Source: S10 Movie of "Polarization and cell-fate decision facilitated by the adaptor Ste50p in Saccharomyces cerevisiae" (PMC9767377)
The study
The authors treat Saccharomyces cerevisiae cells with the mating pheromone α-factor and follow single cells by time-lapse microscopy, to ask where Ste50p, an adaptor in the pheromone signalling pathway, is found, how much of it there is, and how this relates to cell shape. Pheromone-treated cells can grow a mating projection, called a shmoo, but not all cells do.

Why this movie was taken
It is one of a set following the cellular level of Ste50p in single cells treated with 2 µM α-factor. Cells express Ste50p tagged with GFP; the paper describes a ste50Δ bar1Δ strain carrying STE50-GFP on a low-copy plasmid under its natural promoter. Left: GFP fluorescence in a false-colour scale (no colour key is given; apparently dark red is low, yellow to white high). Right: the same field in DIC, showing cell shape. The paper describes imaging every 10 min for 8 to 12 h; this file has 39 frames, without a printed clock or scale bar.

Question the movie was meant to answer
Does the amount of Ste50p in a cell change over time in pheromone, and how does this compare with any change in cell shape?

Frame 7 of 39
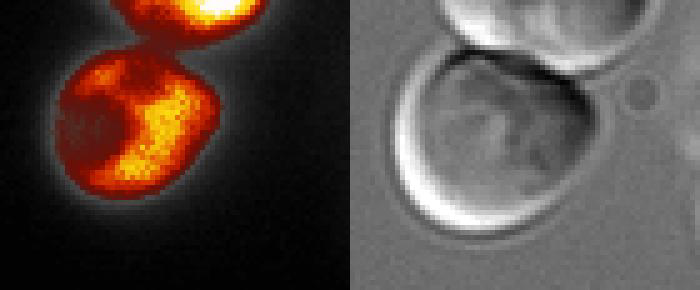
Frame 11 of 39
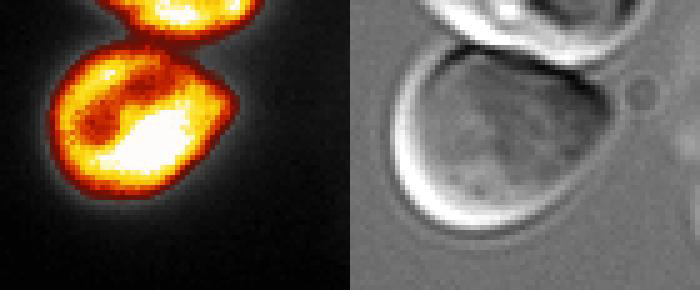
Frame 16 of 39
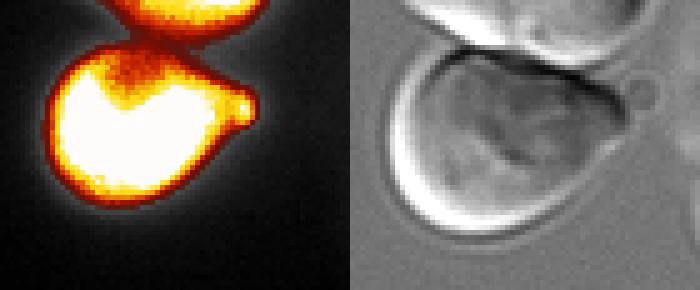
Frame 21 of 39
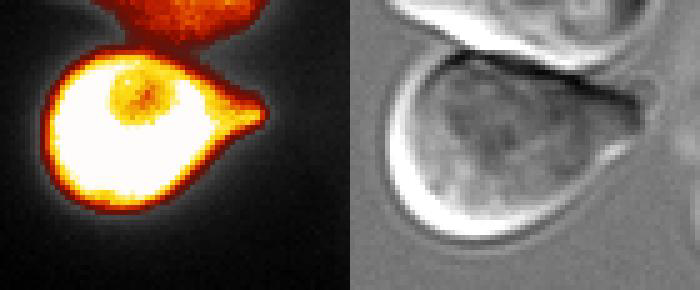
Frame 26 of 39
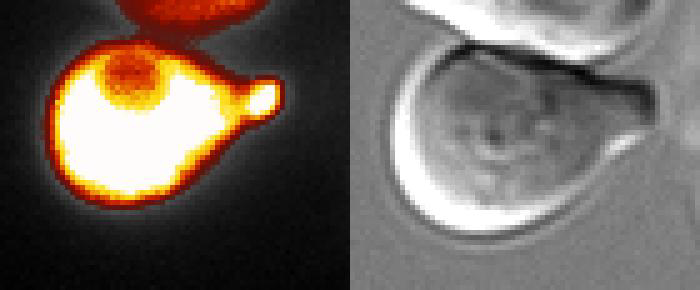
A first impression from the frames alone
Ste50p rises and falls as a single pulse, while the projection it accompanies stays. Frames: body Ste50p-GFP climbs from low-moderate to the top of the display (clearly by frames 10-16), stays there, then falls from about frame 33-34 to a mostly sub-maximal level at frame 39. The DIC projection neither retracts nor swells. Inference: under nominally persistent pheromone the adaptor may be needed to build the shape but not to keep it, or its loss may be part of adaptation or desensitisation. One saturated cell cannot show cause.

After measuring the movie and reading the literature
Signalling adaptor rises, then falls; mating projection stays
In three of three filmed yeast cells that grew a mating projection in pheromone, the signal of the adaptor Ste50p rose and later dimmed while the projection stayed, as the source paper already plots and discusses.

Two tests that would settle this cannot be run here: raw summed GFP with a bleaching control, and removal of Ste50p (or late pheromone renewal) in cells with finished projections. So the pattern can be described, but its cause cannot.

Yeast given mating pheromone switch on mating genes and grow a projection. In 3 of 3 shmooing focal cells (S10, S11, S12), Ste50p-GFP rises, later dims, and the projection stays. In the main movie the clipped fraction of the body climbs to 0.82 at f19, is 0.66 at f34 and 0.01 at f39. The fall starts near f27, earlier than the first reader judged. Because the peak is clipped, I used the unclipped halo beside the cell. It is 27% lower at f37-39 than at f24-28 after background subtraction, but only 11% lower without it. The projection does not retract; the cell lengthens from 265 px at f26 to 282 at f34 and 287 at f39.

Evidence against a purely biological fall must be stated. All 3 neighbours that I measured also dim, including one I first took to be steady. One S14 cell makes a false pulse as it blurs. The two no-shmoo movies opened end at 29-30 frames, too early to test the fall. The better control is the paper's own: its ten no-shmoo cells average near 1.5-fold with no clear fall to 490 min, while ten shmooing cells go from about 3.4 to 2.4. I therefore think that part of the loss is real, at about 75%.

The source paper already has this. Fig 4A appears to show this very cell dimming to 450 min with its projection in place. Fig 4C plots the unimodal pulse, and Fig 5 Part II C repeats it to about 690 min. The text says that Ste50p's further presence "is not required for shmoo retention". The paper also holds exceptions: bimodal or sustained rises in Fig 4E and a shmooing cell with no shown fall in Fig 5. S4 Fig's panels could not be opened.

The first reader's idea, needed to build but not to keep, is the authors' own and is a correlation. A built cell wall would persist in any case (established knowledge). Waning synthesis, dilution, adaptation, pheromone loss and failing health all remain possible (inference). Related pathway kinases are also transiently induced during shmoo formation (PMC5546706). What is left is a small timing detail in one clipped cell. Low score.

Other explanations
1) Photobleaching or another field-wide loss as the main cause of the fall: about 15%; as a contributor about 40%. For: 3 of 3 measured neighbours dim, by about 14% to 45%. Against: the paper's no-shmoo mean does not fall through 490 min; 3 of 3 S13 cells end higher than they began, though only to f29.
2) Focus or light-sheet drift as the main cause: about 10%. The paper uses a highly inclined sheet. For: one S14 cell makes a false pulse (0.59, 0.82, 0.48) as it blurs; the halo falls less than the clipped interior suggests. Against: DIC edge gradient shows no late drop; vacuole still outlined at f39.
3) Display rescaling: under 3%. No abrupt joint jump of body, neighbour and background.
4) Pheromone running low as a contributor: about 15%. Strain lacks Bar1, but pheromone was added once.
5) Late ill health as a contributor: about 15%. Granular interior from about f32; bright inclusion in S11 from about f38.

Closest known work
PMC9767377 (source paper, opened): nearest. Same cell, same rise and partial fall, same persistence, same idea of no role in maintenance. What is left as new: nothing beyond a small timing detail in one cell.
PMC5546706 (opened at passages): under high pheromone many yeast proteins are transiently up-regulated, global translation falls later, and KSS1 and FUS3 are transiently induced during shmoo formation. Same kind of transient in related proteins; no Ste50 passage was returned, and projection upkeep was not in the passages read.
PMC12740845 (opened at search words): RNA-seq before and after alpha-factor; some MAPK components change; no STE50 passage returned.
PMC12187013 (abstract only): Ste12 control of mating-gene timing.

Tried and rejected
Colour inversion by palette path length, replaced by the paper's key. GFP-contour tip length: moves with brightness and meets the neighbour. First DIC length: window capped at column 334, so its late plateau was partly forced; remeasured in a check. A first try at that remeasurement returned nothing. I first called S12's right neighbour steady; after background subtraction it falls about 14%, so that argument against bleaching was withdrawn. S11 halo rises instead of falling, because a neighbour crowds in; unusable. One-frame dips in S11 (f12) and S12 (f3) look like glitches. Searches on Ste50 turnover and adaptation gave nothing closer.

